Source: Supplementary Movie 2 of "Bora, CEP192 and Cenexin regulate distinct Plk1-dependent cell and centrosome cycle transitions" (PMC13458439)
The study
The authors deplete three proteins proposed to activate Plk1 (Bora in the cytoplasm; Cep192 and Cenexin at centrosomes) from human RPE1 cells by siRNA, and test what each contributes to Plk1 activity, Plk1 localisation and the cell and centrosome cycles.

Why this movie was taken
It is one of a set of FRAP (fluorescence recovery after photobleaching) recordings comparing control and depleted cells. This is an hTERT-RPE1 cell treated with Cep192 siRNA. Green is Plk1 tagged with EGFP at its own gene, so it shows where Plk1 is. Cells in G2 were chosen by having two separate centrosomal foci. A 2 µm × 2 µm square around the centrosome was bleached with full 488-nm laser power, then imaged at 1% power. Single panel, one frame every 5 s; the printed clock (min:s) runs from 00:00 to 03:10. Scale bar 5 µm. The frames do not label the bleached area or say which green spots are centrosomes.

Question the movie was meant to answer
In a cell depleted of Cep192, does Plk1-EGFP signal return to a bleached centrosome, and if so how fast and how fully?

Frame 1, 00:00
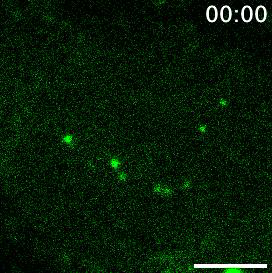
Plk1 is a mitotic kinase that docks through its polo-box domain onto phosphorylated partner proteins, while its kinase domain is switched on by Aurora A phosphorylating the activation loop. In G2 it gathers at centrosomes, where it promotes their maturation, and also at kinetochores (PMC4462105), while the rest stays soluble. Cep192 is known from other work to be a pericentriolar scaffold that brings Aurora A and Plk1 together, so its depletion could remove both docking sites and a local activator.

Here Plk1-EGFP still concentrates in discrete foci above a weak diffuse pool. Two prominent foci about 3.6 µm apart are probably the separated centrosomes of this G2 cell; the dimmer spots, one close beside a bright focus and others scattered or paired, may be early kinetochores, though no second marker confirms either identity. A larger, brighter body cut off at the field's edge cannot be identified, so the pair's identity needs support from where the bleach falls. If they are centrosomes, some Plk1 reaches them despite the siRNA, through other docking proteins or residual Cep192. Both foci are intact, so this is probably the pre-bleach state.

Bleaching will destroy EGFP fluorescence without removing the kinase. Any recovery must therefore come from unbleached Plk1 binding there, mostly by replacing bleached molecules that leave: its rate will report turnover, and its extent the exchangeable fraction.

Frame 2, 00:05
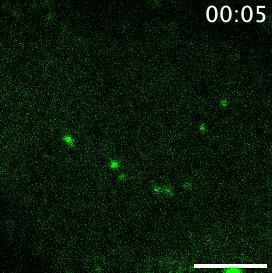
Plk1 keeps the same distribution over these 5 s: both prominent foci persist and the weaker foci stay in nearly the same places, so there is no sign of a bleach in this field yet. Every site nevertheless loses some signal, about 10 to 15% at the prominent foci and 15 to 30% at the weak ones, and the diffuse pool also dims slightly. A loss shared by separate sites is more likely gradual bleaching, reversible dark states of EGFP or a small focus change than Plk1 leaving all of them at once. It means the pre-bleach level itself is uncertain by roughly a tenth.

Even a steady brightness would not mean the same molecules stay put, because bound Plk1 could be exchanging with the soluble pool at balanced rates, which only bleaching can reveal.

One prominent focus has a short extension on one side, already faintly present at 00:00. It may be Plk1 on surrounding pericentriolar material or an overlapping second site, rather than new recruitment.

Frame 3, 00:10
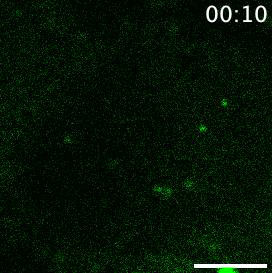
The bleach has now destroyed about 80 to 90% of the EGFP fluorescence at both prominent foci, while Plk1 itself should still be docked there. The dimmer spot beside one focus is no longer detectable, but the more distant foci persist, so Plk1 has not simply left its binding sites across the cell. That the bleach hit this pair supports the first note's view that they are the centrosomes, though without a marker it is not proof. They lie too far apart for one 2 µm square, so each was probably bleached.

The soluble Plk1 pool lost fluorescence too, by more than half across a broad region around the foci but by only about a tenth in the cytoplasm at the cell's far side. The beam probably passed through the nucleus lying above or below the centrosomes, and mobile nuclear Plk1 moved through it during the pulse. Centrosomes of G2 RPE1 cells do tend to lie near the centre of the nucleus in projection (PMC7262599).

Faint signal remains at both foci, more clearly at the one farther from the weaker spots. It may be Plk1 that escaped bleaching or fluorescent Plk1 that has already bound within 5 s; this frame cannot separate them, but it sets the baseline for recovery.

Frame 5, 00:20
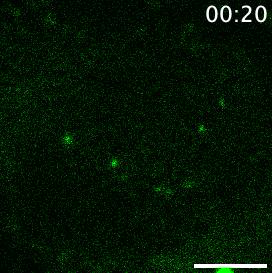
Fluorescent Plk1 is returning to both bleached foci within seconds, so their docking sites survived the pulse and are exchanging kinase with the soluble pool. Both brighten by 00:15 and again by 00:20, when each holds about 55% of its earlier signal. The focus nearer the weaker spots began fainter but now has a core about as bright as the other's. The weak spot beside it is faintly detectable again in its old place, so its binding sites also remained and are exchanging.

The darkened surroundings have partly refilled, as expected if unbleached soluble Plk1 diffuses in. The foci now stand out far above that background, so diffusion alone cannot explain their recovery; Plk1 must be binding. Reversible EGFP dark states could add to the rise.

Over the same 10 s the five distant, unbleached foci all dim, together by about a quarter. That mirrors the recovery: their fluorescent Plk1 is probably leaving and being replaced by bleached kinase from the depleted pool around them, although imaging bleaching or focus drift could contribute. Plk1 therefore seems to exchange quickly at these sites as well.

Thus substantial Plk1 turnover persists despite Cep192 siRNA, supported by other docking partners or residual Cep192. Whether it is slower than in control cells, and where recovery will level off, cannot be judged yet.

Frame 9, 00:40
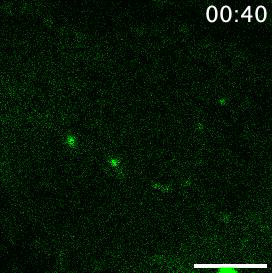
Plk1 is still binding at both bleached foci, but its recovery has slowed, as expected when the fastest-exchanging sites have already swapped most of their bleached kinase. The focus farther from the weaker spots reaches about 70 to 75% of its earlier signal by 00:25 and then only fluctuates, while the nearer one climbs more slowly and gets there by about 00:40. Half of the rise takes roughly 5 to 8 s, which 5 s sampling barely resolves, so much of this Plk1 stays bound only for seconds to tens of seconds. This may be the start of a plateau, though a slower fraction could hide in the noise, and bleached soluble Plk1 would lower the final level.

The farther focus has regained a short extension toward its partner, so Plk1 docks again on a neighbouring site or on surrounding pericentriolar material. The pair's centres move slightly closer, by about 0.2 µm, which could reflect this uneven refilling or small drift rather than centrosome movement.

Most of the unbleached weak sites lose a little more signal and then begin to level off, much as the bleached foci do. This fits continued exchange with a pool that now contains bleached kinase. The dim diffuse area, a broad oval that includes these sites, stays darker than the cytoplasm outside it, so the sites probably lie in a nucleus whose Plk1 pool is refilled only slowly across the envelope.

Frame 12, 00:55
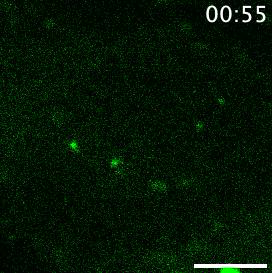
Plk1 at both bleached foci is now close to a steady state, with incoming fluorescent kinase roughly balanced by departing kinase. Neither focus gains signal beyond frame-to-frame flicker, which supports the plateau suggested at 00:40 without giving a mobile fraction, since that needs measured intensities corrected for bleaching of the whole pool.

The focus farther from the weaker spots shifts about 0.35 µm toward its partner, mostly after 00:45, narrowing the pair from about 3.3 to 3.1 µm. Its partner and the two distant unbleached spots barely move, so drift of the whole cell is unlikely. The peak leaves its old place, which fits a moving centrosome better than the uneven refilling suggested earlier. Microtubule motors such as dynein, or tugging on the nuclear envelope, could drive this, though tilting in depth could look similar. Plk1 stays concentrated throughout, so its docking sites probably travel with the centrosome.

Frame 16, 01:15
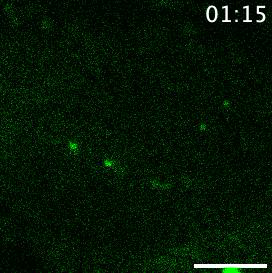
Plk1 has levelled off at both bleached foci, where binding and loss still look roughly balanced, but the presumed centrosomes keep approaching each other. This time the focus nearer the weaker spots does most of the moving, by about 0.4 µm, while its partner stays nearly in place. The gap narrows from about 3.1 to 2.7 µm, fastest in the first 5 s and more slowly after.

The faint spot beside the moving focus stays behind, so it is probably a separate Plk1 site, such as a kinetochore, rather than pericentriolar material attached to that centrosome. The distant pair shifts about 0.3 µm the opposite way, so uniform drift cannot explain the approach, although nuclear movement or cell deformation could contribute.

G2 centrosomes are generally pushed apart by the kinesin Eg5. Here inward forces, perhaps from dynein, may be winning briefly; tilting in depth is also possible. Without a control cell, this cannot be attributed to Cep192 loss.

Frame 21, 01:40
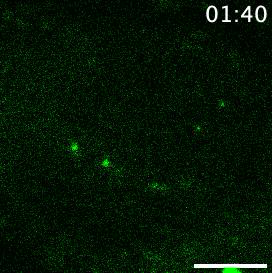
Plk1 stays in near-balanced exchange at both bleached foci, whose signal flickers without a lasting rise or fall, so any slower fraction still to be replaced must be small relative to the noise. The presumed centrosomes carry their Plk1 docking sites with them as they keep approaching: the gap shrinks fairly gradually from about 2.7 to 2.4 µm, roughly 0.6 µm per minute. The approach has now lasted roughly a minute, so the last note's "briefly" fits less well, and net inward pulling, or Eg5 pushing too weak to oppose it, becomes more plausible.

The focus nearer the weaker spots moves about 0.2 µm, its partner about 0.1 µm the other way. All five distant weak sites shift by about 0.1 to 0.3 µm in the same direction as the nearer focus. Most of its step may therefore be carried by nuclear movement, rotation or cell deformation, with the partner failing to follow. Tilting in depth remains possible, and nothing here ties the approach to Cep192 loss.

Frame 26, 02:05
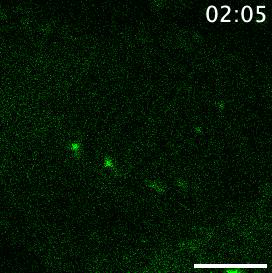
The presumed centrosomes have stopped closing in on each other, so the forces on them now look roughly balanced. Their gap fluctuates between about 2.3 and 2.5 µm: it is narrowest at 01:55, then reopens to slightly wider than at 01:40, mostly because the focus nearer the weaker spots steps back while its partner barely moves. The distant pair shows no matching trend. This weakens the last note's case for sustained inward pulling. Eg5 pushing and dynein-linked pulling may trade dominance over tens of seconds, although small changes in tilt or peak position could also produce shifts this size.

Plk1 remains concentrated at both foci almost two minutes after the bleach, with flicker but no late rise. The exchanging fraction was therefore probably replaced early. A small slow fraction could still be hidden if gradual bleaching by the imaging light offsets new binding, so the plateau alone cannot show that recovery was complete.

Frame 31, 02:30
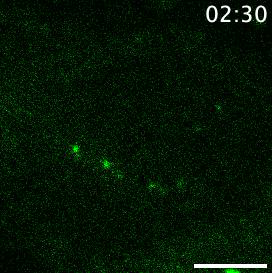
The presumed centrosomes shift back and forth around a gap of roughly 2.5 µm, which fits the near-balance of forces suggested at 02:05. The gap holds at about 2.6 µm until 02:15, then shrinks to about 2.4 µm by 02:30, as both foci step inward by about 0.15 µm. That is about 1 µm per minute, at least as fast as the earlier approach, so inward pulling may have regained a brief advantage. But each step is small, and one distant spot shifts by a similar amount, so nuclear or cell deformation could contribute.

Plk1 stays concentrated at both foci without a lasting change, so the exchange plateau persists. The faint site just beyond the moving focus becomes clearer from 02:20. A little more Plk1 may be binding there, but a faint structure coming into focus would look the same. Its gap from the centrosome, about 1.2 µm, supports its being a separate site.

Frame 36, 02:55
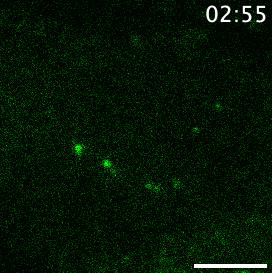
The weaker Plk1 sites on the far side of the nearer centrosome now move toward it, while that centrosome ends almost where it was. All five distant sites shift in the same direction, the closer ones by about 0.2 to 0.25 µm and the two on the far side of the cell by about 0.1 to 0.15 µm. If these are kinetochores, a shared shift of this kind looks like movement, rotation or mild deformation of the nucleus rather than single kinetochores being pulled. Microtubule forces on the nuclear envelope could drive it, but nothing here shows them. The faint adjacent site also comes closer, with its separation falling from about 1.2 to 0.7 µm, but its dim centre wavers by about 0.2 µm between frames, so the lasting part is probably nearer 0.25 µm.

The centrosome gap drops from about 2.4 to 2.15 µm within 5 to 10 s, then fluctuates around 2.2 µm. The partner supplies most of the net change, moving inward by about 0.15 µm, so any renewed pulling was brief.

Plk1 stays concentrated at both bleached foci. The farther one looks fuller than at 02:30, but it dimmed in between, so late recovery is unproven. The bright body at the field's edge is gone by 02:35; it may have moved out of view or focus, so its identity stays unresolved.

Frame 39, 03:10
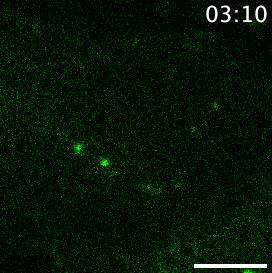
The presumed centrosomes draw slightly closer again, from about 2.2 to 2.05 µm, mostly by 03:05, as the nearer one steps inward. The faint adjacent site lags, widening their separation from about 0.7 to 0.9 µm, though this is close to its frame-to-frame wavering. Two unbleached spots on the far side of the cell shift about 0.1 µm in the same direction as the nearer centrosome, so nuclear or cell movement may contribute.

Over the recording the gap shrank from about 3.6 µm. The nearer centrosome and all the weak sites moved 0.55 to 0.7 µm in one common direction, while the farther centrosome moved about 0.9 µm the opposite way. Relative to the presumed kinetochores, then, it is mainly the farther centrosome that travelled inward, by about 1.5 µm, with its partner staying within about 0.3 µm. Net inward force or tilting in depth could produce this.

Plk1 stays concentrated at both foci. The farther one is as full at 03:05 as at 02:55 but dims again now, so this was probably flicker, or its extension coming into focus, rather than late recovery. In this siRNA-treated cell, Plk1 therefore still docks and exchanges, mostly within 15 to 30 s of the bleach, to about 70 to 75% of its earlier level. Part of the shortfall reflects the soluble pool's own loss, so completeness, and any effect of Cep192 loss, need corrected intensities and several control cells.

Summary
Plk1 cycles between a soluble pool and docking sites, where its polo-box domain binds phosphorylated partners. At 00:00–00:05, Plk1-EGFP was concentrated in two prominent foci, probably the G2 centrosomes, and in weaker sites that may be kinetochores. The bleach, first visible at 00:10, removed 80–90% of the fluorescence from both prominent foci, erased the faint site beside one, and strongly dimmed a broad area that is probably the nucleus. Unbleached kinase then bound again: both foci reached about 55% of their earlier signal by 00:20, and levelled off at 70–75%, one by 00:25 and the other by about 00:40. Meanwhile the unbleached weak sites lost about a third of their signal, mostly by 00:30, as expected if they exchange Plk1 with a partly bleached nuclear pool.

While this exchange continued, the presumed centrosomes drew together from about 3.6 to 2.05 µm. Most of the approach fell between 00:45 and 01:55, followed by fluctuation and smaller inward steps until 03:10. Plk1 stayed concentrated throughout, so its docking sites probably moved with the centrosomes. Net inward force could explain the approach, but tilting in depth could look similar.

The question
The movie answers this partly. Plk1-EGFP does return to bleached foci in this Cep192 siRNA-treated cell: compare 00:05 (before), 00:10 (bleached) and 00:15–00:40 (recovery). Half of the return takes roughly 5–8 s, near the limit of 5 s sampling, and 00:40–03:10 show a plateau at about 70–75% of the pre-bleach signal. Diffuse signal in the cytoplasm ends at only about 80–85% of its own earlier level, so much of the shortfall probably reflects lost fluorescent Plk1 and imaging bleaching rather than Plk1 that cannot exchange. Completeness is therefore not settled. In the study's siControl recording the paired foci also recover within tens of seconds, to roughly 80–85%, but their pre-bleach signal is clipped, so that figure is only an upper estimate. Centrosome identity is inferred, and depletion is not shown. One cell of each kind cannot say whether Cep192 loss changes the rate or extent.

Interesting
First, the presumed centrosomes approach by about 1.5 µm, although G2 centrosomes generally separate. Measured against the weak sites, the farther centrosome does nearly all the travelling. In U2OS cells separation is reversible: dynein and perinuclear actin with microtubules oppose Eg5, and one centrosome moves more than the other (PMC7262599). A similar imbalance is possible here. I am fairly sure the projected gap shrinks, but unsure of the cause. Three-dimensional tracking with a centriole marker, in control and depleted cells with and without Eg5 or dynein inhibition, would test this.

Second, the weak sites seem to exchange Plk1 quickly too. The bleached one beside the nearer centrosome regained its low plateau by about 00:20–00:35, while the unbleached ones dimmed on a similar time scale. Their low final level, compared with the centrosomes, may come from a nuclear pool that lost more fluorescence, about 40%, and is separated from the cytoplasm by the envelope. Confidence is moderate, because these sites are dim and focus may have changed. Separate FRAP of marked kinetochores and of the nuclear pool, with z-stacks, would test it.

Third, the weak sites and the nearer centrosome moved 0.55–0.7 µm in a common direction over the recording. Nuclear or whole-cell movement could explain this, since centrosomes are tethered to the nucleus by dynein in G2 (PMC2850381). I am fairly sure of the movement, but not of its cause. Imaging the nuclear envelope, with and without microtubule depolymerisation, would test it.

